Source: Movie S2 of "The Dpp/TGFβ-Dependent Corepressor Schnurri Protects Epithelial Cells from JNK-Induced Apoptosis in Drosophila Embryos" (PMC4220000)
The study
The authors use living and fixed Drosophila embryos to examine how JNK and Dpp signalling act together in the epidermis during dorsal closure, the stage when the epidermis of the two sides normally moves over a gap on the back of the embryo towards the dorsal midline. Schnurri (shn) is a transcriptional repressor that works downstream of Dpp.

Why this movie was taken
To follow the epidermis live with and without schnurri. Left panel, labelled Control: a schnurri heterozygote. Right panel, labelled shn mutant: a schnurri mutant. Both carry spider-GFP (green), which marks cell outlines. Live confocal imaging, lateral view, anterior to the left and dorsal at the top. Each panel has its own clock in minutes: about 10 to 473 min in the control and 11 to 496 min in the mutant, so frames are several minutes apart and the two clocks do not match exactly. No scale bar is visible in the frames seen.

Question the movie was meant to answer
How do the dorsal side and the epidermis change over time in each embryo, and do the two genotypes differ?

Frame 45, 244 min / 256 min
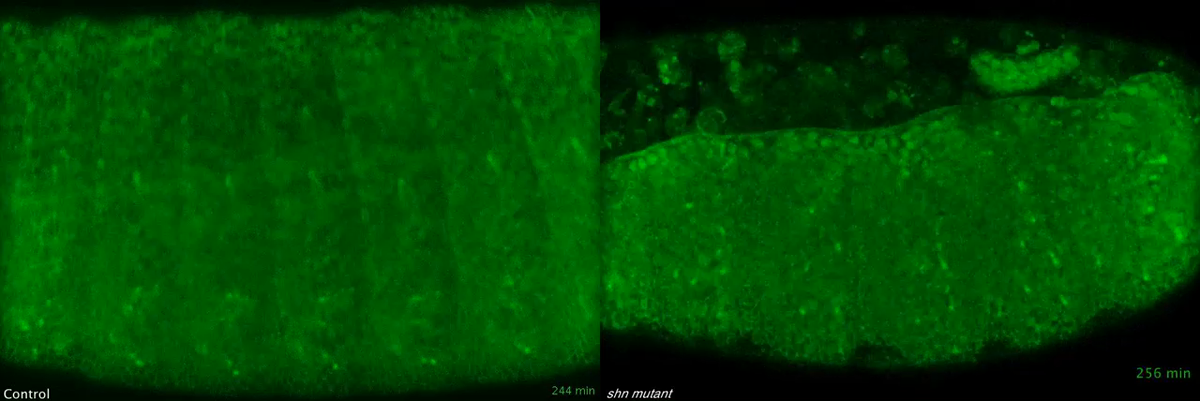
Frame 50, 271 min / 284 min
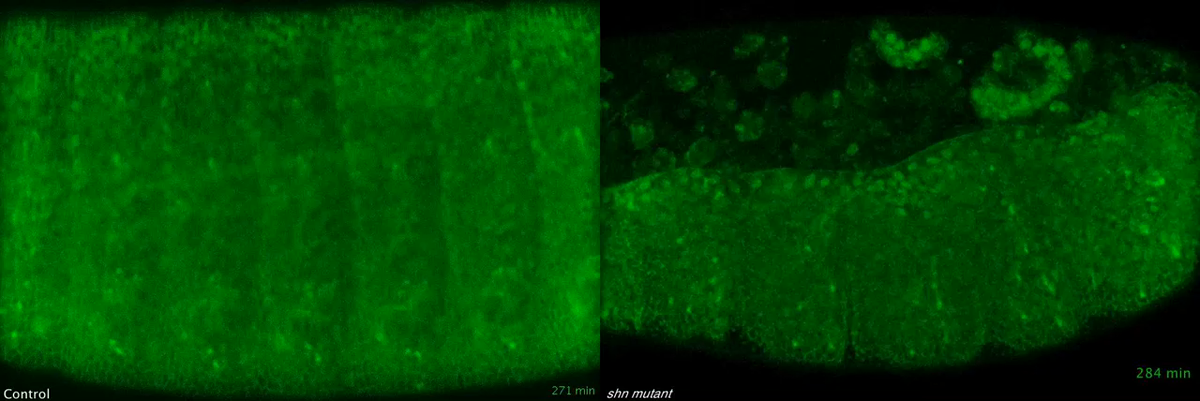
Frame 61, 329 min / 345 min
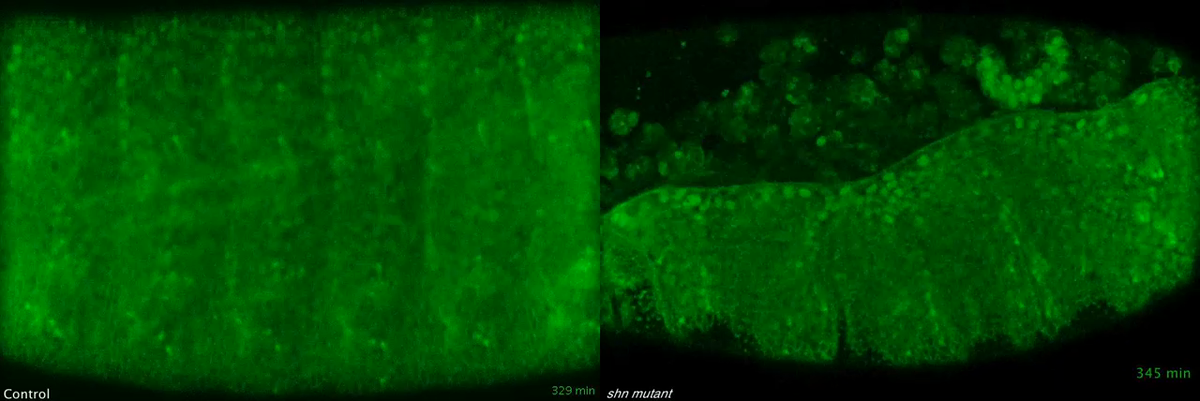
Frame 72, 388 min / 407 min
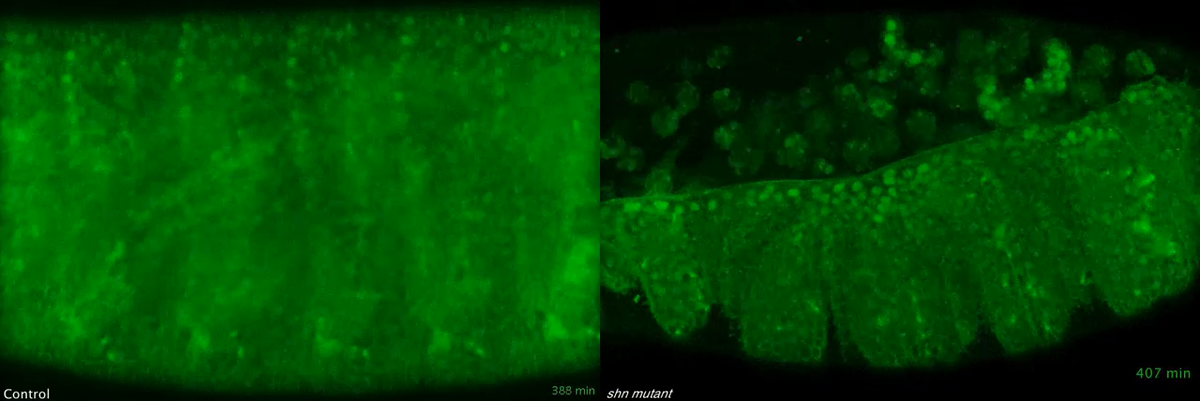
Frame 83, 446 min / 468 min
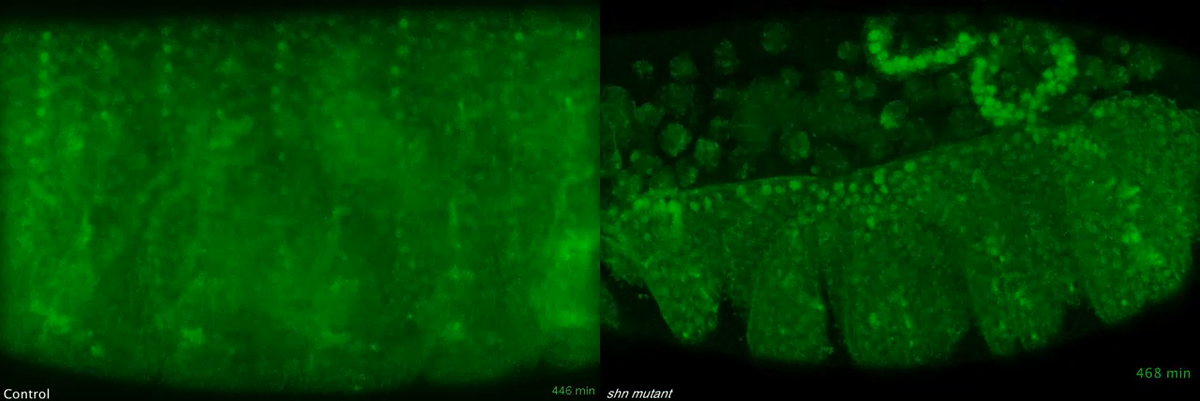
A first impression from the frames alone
The exposed beaded loops may be a convoluted thin tubule, such as a Malpighian tubule, rather than a gut wall around a lumen. Seen: a chain of bright rounded cells, only about one to two cells wide, appears as a crescent, becomes a cup or ring, and is joined by a second arc. By 479-496 min the two nearly form one S-like curve. The ring opens and closes several times while its cells stay compact. Inference: a narrow coiled tubule crossing the imaged depth explains the constant narrow width, the reopening and the meeting arcs at least as well as a gut cross-section, which I favoured in earlier notes. Malpighian tubules arise posteriorly, and in other work Dpp guides the anterior pair. Their position in an embryo lacking a Dpp effector and a closed back could therefore be informative. A section of midgut or hindgut, or a displaced row of heart-lineage cells, remains possible.

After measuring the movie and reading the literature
Beaded loops are probably exposed insect kidney tubules
In the one living schnurri mutant fly embryo filmed, the glowing beaded loops in the unclosed back are probably thin kidney (Malpighian) tubules laid bare rather than a section of gut wall, though no kidney marker was imaged in that embryo; a fixed mutant in the same paper shows a marked tubule-like organ in the same place.

Three decisive tests cannot be run: no kidney-tubule marker, no z-stack and no second membrane-marked mutant is available. The identity below is therefore inferred, for one embryo.

When the back of the schnurri mutant fails to close, the inside of the embryo is laid open. From about frame 42 a bright beaded structure stands out in the posterior part of this opening, in all 34 frames inspected from 43 on. It starts as a thick crescent, becomes a cup and then an almost closed ring, while a second arc enters in front of it. The first reader saw this correctly. Two details change. The chain is not of constant width: the posterior arc goes from 26 to about 19 pixels, with a reversal at frame 62, and an independent measure agrees; the anterior arc does not thin. Cells are about 10 pixels across, so the chain ends about two cells wide. The opening and closing of the ring includes stretches of tube fading in and out, as a coil crossing the imaged depth would (inference).

A Malpighian tubule is the best explanation, at about 84%. Fly renal tubules begin with 10-12 cells around the lumen and narrow to two while lengthening fourfold in about five hours (PMC4251826). Gut wall fits less well, because the anterior arc is an open hook and the enclosed space holds loose cells like those outside. A thin strand from the ring towards the epidermis at frames 74-83 could be either gut or the near end of a tubule.

The strongest support is in the source paper. Figure 4D, a fixed schnurri mutant stained for Cut to count neurons, shows a bent Cut-positive organ inside the gap at this position, and Cut stains renal tubules in the tubule papers. It is one younger embryo, its organ is thicker, and the control has a counterpart, so it supports identity and not a mutant effect. Figure S3D shows the loops themselves and its legend says gut. Its time stamps do not all match the movie, so rates should not be read closely.

The biology is known. Dpp guides anterior tubules, and Bunt and colleagues cite Jack and Myette (1999) for defective tubules in schnurri mutants (PMC2941037); I could not open the 1999 paper. The other three movies show no recognisable chain and cannot decide.

What remains is a probable correction of a label, from gut to renal tubule. Whether tubules elongate normally without Schnurri is untested.

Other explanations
Midgut or hindgut wall in section (about 0.09). For: the Fig S3D legend says the gut is progressively exposed; a U or ring enclosing a space resembles a cut tube; at frames 74-83 a thin strand runs from the base of the ring towards the epidermis, so the structure is not wholly free. Against: the anterior arc is an open hook, the enclosed space holds dim loose cells like those outside, and the chain is only about two beads wide. The strand could equally be the proximal part of a tubule.
Heart-lineage row or fat body (about 0.04). For: beaded, dorsal. Against: heart cells should follow the epidermal edge; these are freestanding loops confined to the posterior half. An unidentified row of round cells does lie just under the edge.
Clumped macrophages or shed cells (about 0.02). For: the authors describe macrophages there, and one loose cell reaches 1.35 times epidermal brightness (frame 84). Against: the chain keeps order for about 45 frames and late segments reach about 1.6 times epidermal brightness; early the ratio is only 1.15-1.3.
Focus or display artefact (below 0.01): persists through flicker, no repeated frames.

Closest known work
Nearest: PMC2941037 (Bunt 2010, passages opened). Dpp from dorsal epidermis and midgut guides anterior renal tubules and blocking the pathway stalls them; it states that Jack and Myette (1999) describe defective tubule morphogenesis in thick veins, punt and schnurri mutants. Same gene and organ. Left as new: only a live view of probable tubules lying in the open back. Jack and Myette itself was not found or opened, so even that may be covered in part.
PMC3898071 (2013, passages opened): tip cells anchor tubules against Dpp-guided forward movement; without guidance tubules stall posteriorly. Same organ, other genotypes.
PMC4251826 (2014, passages opened): tubule convergent extension, 12 to 2 cells around. Same direction of thinning; not schnurri.
PMC4220000 (source): loops pictured and called gut; Cut-positive organ pictured, unlabelled.

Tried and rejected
Segmentation with an epidermis-based threshold lost the chain whenever it touched the epidermis or fell below threshold; traced axes and a local threshold were used instead. Bead spacing by autocorrelation was weak (peaks at most 0.35) and inconsistent, so none is claimed. Control tubules under closed skin: only blurred bands, gut or tubule. Nuclear rows in S3 and S4 could not be told from amnioserosa, yolk or debris. Continuity of the two arcs could not be decided. The claim in my first draft that the ends are free was dropped because of the strand at frames 74-83.

